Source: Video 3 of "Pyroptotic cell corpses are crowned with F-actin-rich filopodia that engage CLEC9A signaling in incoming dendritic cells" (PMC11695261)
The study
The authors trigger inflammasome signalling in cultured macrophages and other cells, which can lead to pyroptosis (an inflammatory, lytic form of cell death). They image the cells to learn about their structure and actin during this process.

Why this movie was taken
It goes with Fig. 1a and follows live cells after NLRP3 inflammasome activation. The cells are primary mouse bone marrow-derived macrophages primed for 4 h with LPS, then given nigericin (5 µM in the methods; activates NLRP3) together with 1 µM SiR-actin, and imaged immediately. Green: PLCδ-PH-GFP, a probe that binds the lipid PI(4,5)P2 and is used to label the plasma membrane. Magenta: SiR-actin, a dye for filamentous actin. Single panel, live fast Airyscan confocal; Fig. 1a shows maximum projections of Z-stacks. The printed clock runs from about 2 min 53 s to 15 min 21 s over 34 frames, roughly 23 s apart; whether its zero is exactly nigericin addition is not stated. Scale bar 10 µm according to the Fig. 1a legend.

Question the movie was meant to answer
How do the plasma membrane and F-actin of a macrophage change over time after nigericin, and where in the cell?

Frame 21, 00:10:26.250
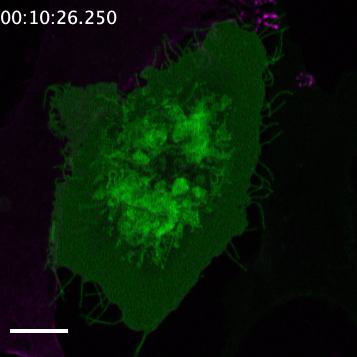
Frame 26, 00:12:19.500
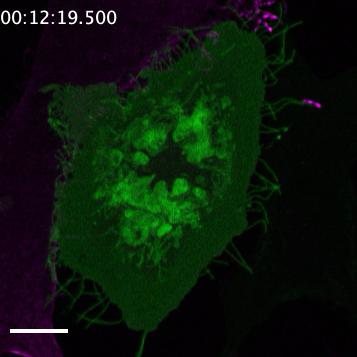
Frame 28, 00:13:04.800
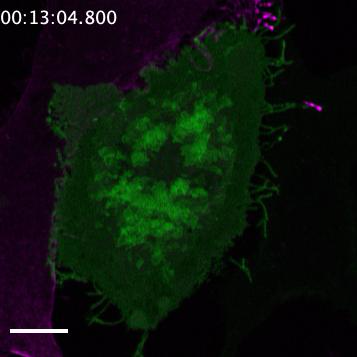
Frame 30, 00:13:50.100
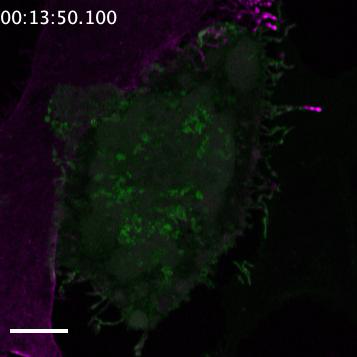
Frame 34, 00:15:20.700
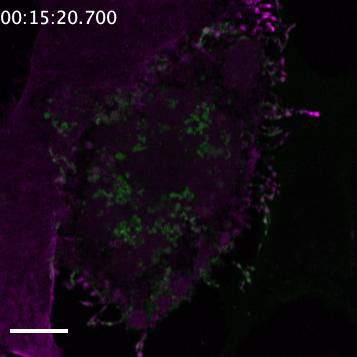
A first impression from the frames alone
Remnant filopodia seem to divide into probe-retaining and SiR-actin-rich segments. Seen: after the body loses PLCδ-PH-GFP, some filopodial pieces (lower right, upper left) stay probe-rich with weaker SiR-actin, while others (upper-right flank, lower left) become SiR-actin-rich beads with little probe; mixed pieces also occur. The two signals often alternate along one process instead of rising together. Inference: beading may pinch some segments into resealed tubes or vesicles that trap probe and keep dye out, while open segments lose probe and admit dye to their actin. Filopodia on one corpse would then differ in barrier state, and so in whether their actin is exposed to outside receptors.

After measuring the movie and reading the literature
Dead macrophage filopodia change colour at different rates
In two ruptured macrophages, leftover filopodia kept the green membrane probe to varying degrees while nearly all measured pieces also took up the actin dye, so the patchy colours look like a gradient and not a clean split into sealed and open pieces.

What cannot be tested comes first. Whether any piece of filopodium is sealed needs an impermeant actin probe and a general membrane dye, and neither exists here. The claims below rest on one cell in the main movie and one in Video 4.

When the main cell ruptures, its body loses the green PI(4,5)P2 probe (frames 28-31) but its filopodia change colour unevenly. Upper-right processes collapse into magenta-rich beads, while a long right process and a lower-right tuft stay greener. In nine regions the magenta fraction at frame 34 spans 0.45-0.71; equal-ratio structures passed through compression give 0.50-0.55. Regional heterogeneity is therefore real. Fine alternation along a process is not secure, because the file's colour is blurred and green leaks into magenta.

Two states are not supported. SiR rose in 37 of 38 tracked points, also after leak subtraction, and one distribution fits better than two. Retained green did not predict SiR gain. The long right segment kept its green while SiR tripled.

Video 4, with a different trigger, repeats the mixed picture. Round beads became commoner around rupture, from 9 of 52 peaks to 29 of 33, and some were there before it. This supports the beading half of the first reader's idea. The trapping half predicts that beads keeping probe exclude dye. Yet 12 of 13 such beads gained dye, or 29 of 33 at a looser threshold.

Some results went the other way. An apparent positive link between retained green and dye uptake vanished when leak was subtracted, so I no longer use it. Beads gained about half as much dye as magenta peaks, which fits either less actin or slower access, and is partly a selection effect. One of 28 Video 4 beads and one of four upper-left spots kept green without dye gain. Since the dye is weakly permeant, dye entry does not strictly disprove a seal.

The best reading is uneven but graded change, cause untested. The source paper already shows the mixed corpse in Fig. 1a, reports budding along filaments and shows beads by SEM. Fig. 2f uses the same labels but is too coarse for segments. Beads-on-a-string protrusions are known from apoptotic monocytes (PMC4490561). What is left as new is a modest per-segment measurement, and the open possibility of a rare closed vesicle.

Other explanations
The percentages overlap where mechanisms can coexist.

1. Sealing or pinching as the general cause of the colour split: about 10%. For: round beads increase around rupture in Video 4, 9 of 52 peaks at frame 228, 21 of 52 at 244, 29 of 33 at 250; SEM beads; beads gain less SiR than strands; the few flat pieces. Against: most probe-retaining pieces gain dye (12 of 13; 29 of 33). Caveat: the dye is weakly permeant, so a sealed sac could stain slowly and dye entry does not strictly disprove a seal.

2. Actin-content differences without a barrier difference: about 45%, part of the main explanation. For: strands turn magenta and round beads stay whiter. Cannot be separated from reduced access here.

3. Display or compression as the whole cause: about 5%. It can create fine alternation and the positive correlations but not the regional range 0.45-0.71; the published still shows the mixture.

4. Local PI(4,5)P2 loss without opening: about 10%; untested.

5. Bleaching, focus or motion: about 5%. Bleaching cannot raise SiR, but processes do collapse.

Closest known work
Opened: PMC11695261 (source, in part). Same cells; shows filopodia, SiR entry after rupture, the mixed-colour still and bead-like buds by SEM. Left as new: only the per-segment measurement that probe loss and dye gain are uneven and graded.
Opened: PMC4490561 (passages). Apoptotic THP-1 monocytes form beads-on-a-string protrusions that shear into apoptotic bodies. Similar shape; different death and no two-colour test of remnant access in the passages read.
Abstract only, not opened: PMC12817897 (pyroptotic ghosts and beaded apoptopodia in influenza-infected macrophages); PMC11706780 (axonal pearling from membrane mechanics); PMC11913443 (GSDMD/NINJ1-linked microvesicle release).

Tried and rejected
- Withdrawn from my first version: that Video 4 beads keeping more green gain MORE SiR, "the reverse of sealing". It does not survive leak subtraction (rho 0.42 to 0.12; other thresholds 0.31 to 0.03 and 0.74 to 0.38, all non-significant).
- Negative pixel correlations just after rupture in Video 4 (-0.34 to -0.11) came from a ring that includes body edge; with a larger inner radius they are -0.19 to 0.28.
- Green-magenta peak spacing: null (6.4 px; null 5.0-7.6).
- Round-bead count failed in a check and was rerun; it supports beading, partly before rupture.
- The upper-left ROI fraction (0.22) was rejected as a measure because of the neighbour cell; single spots were used instead.
- Lattice movies: not resolved enough.

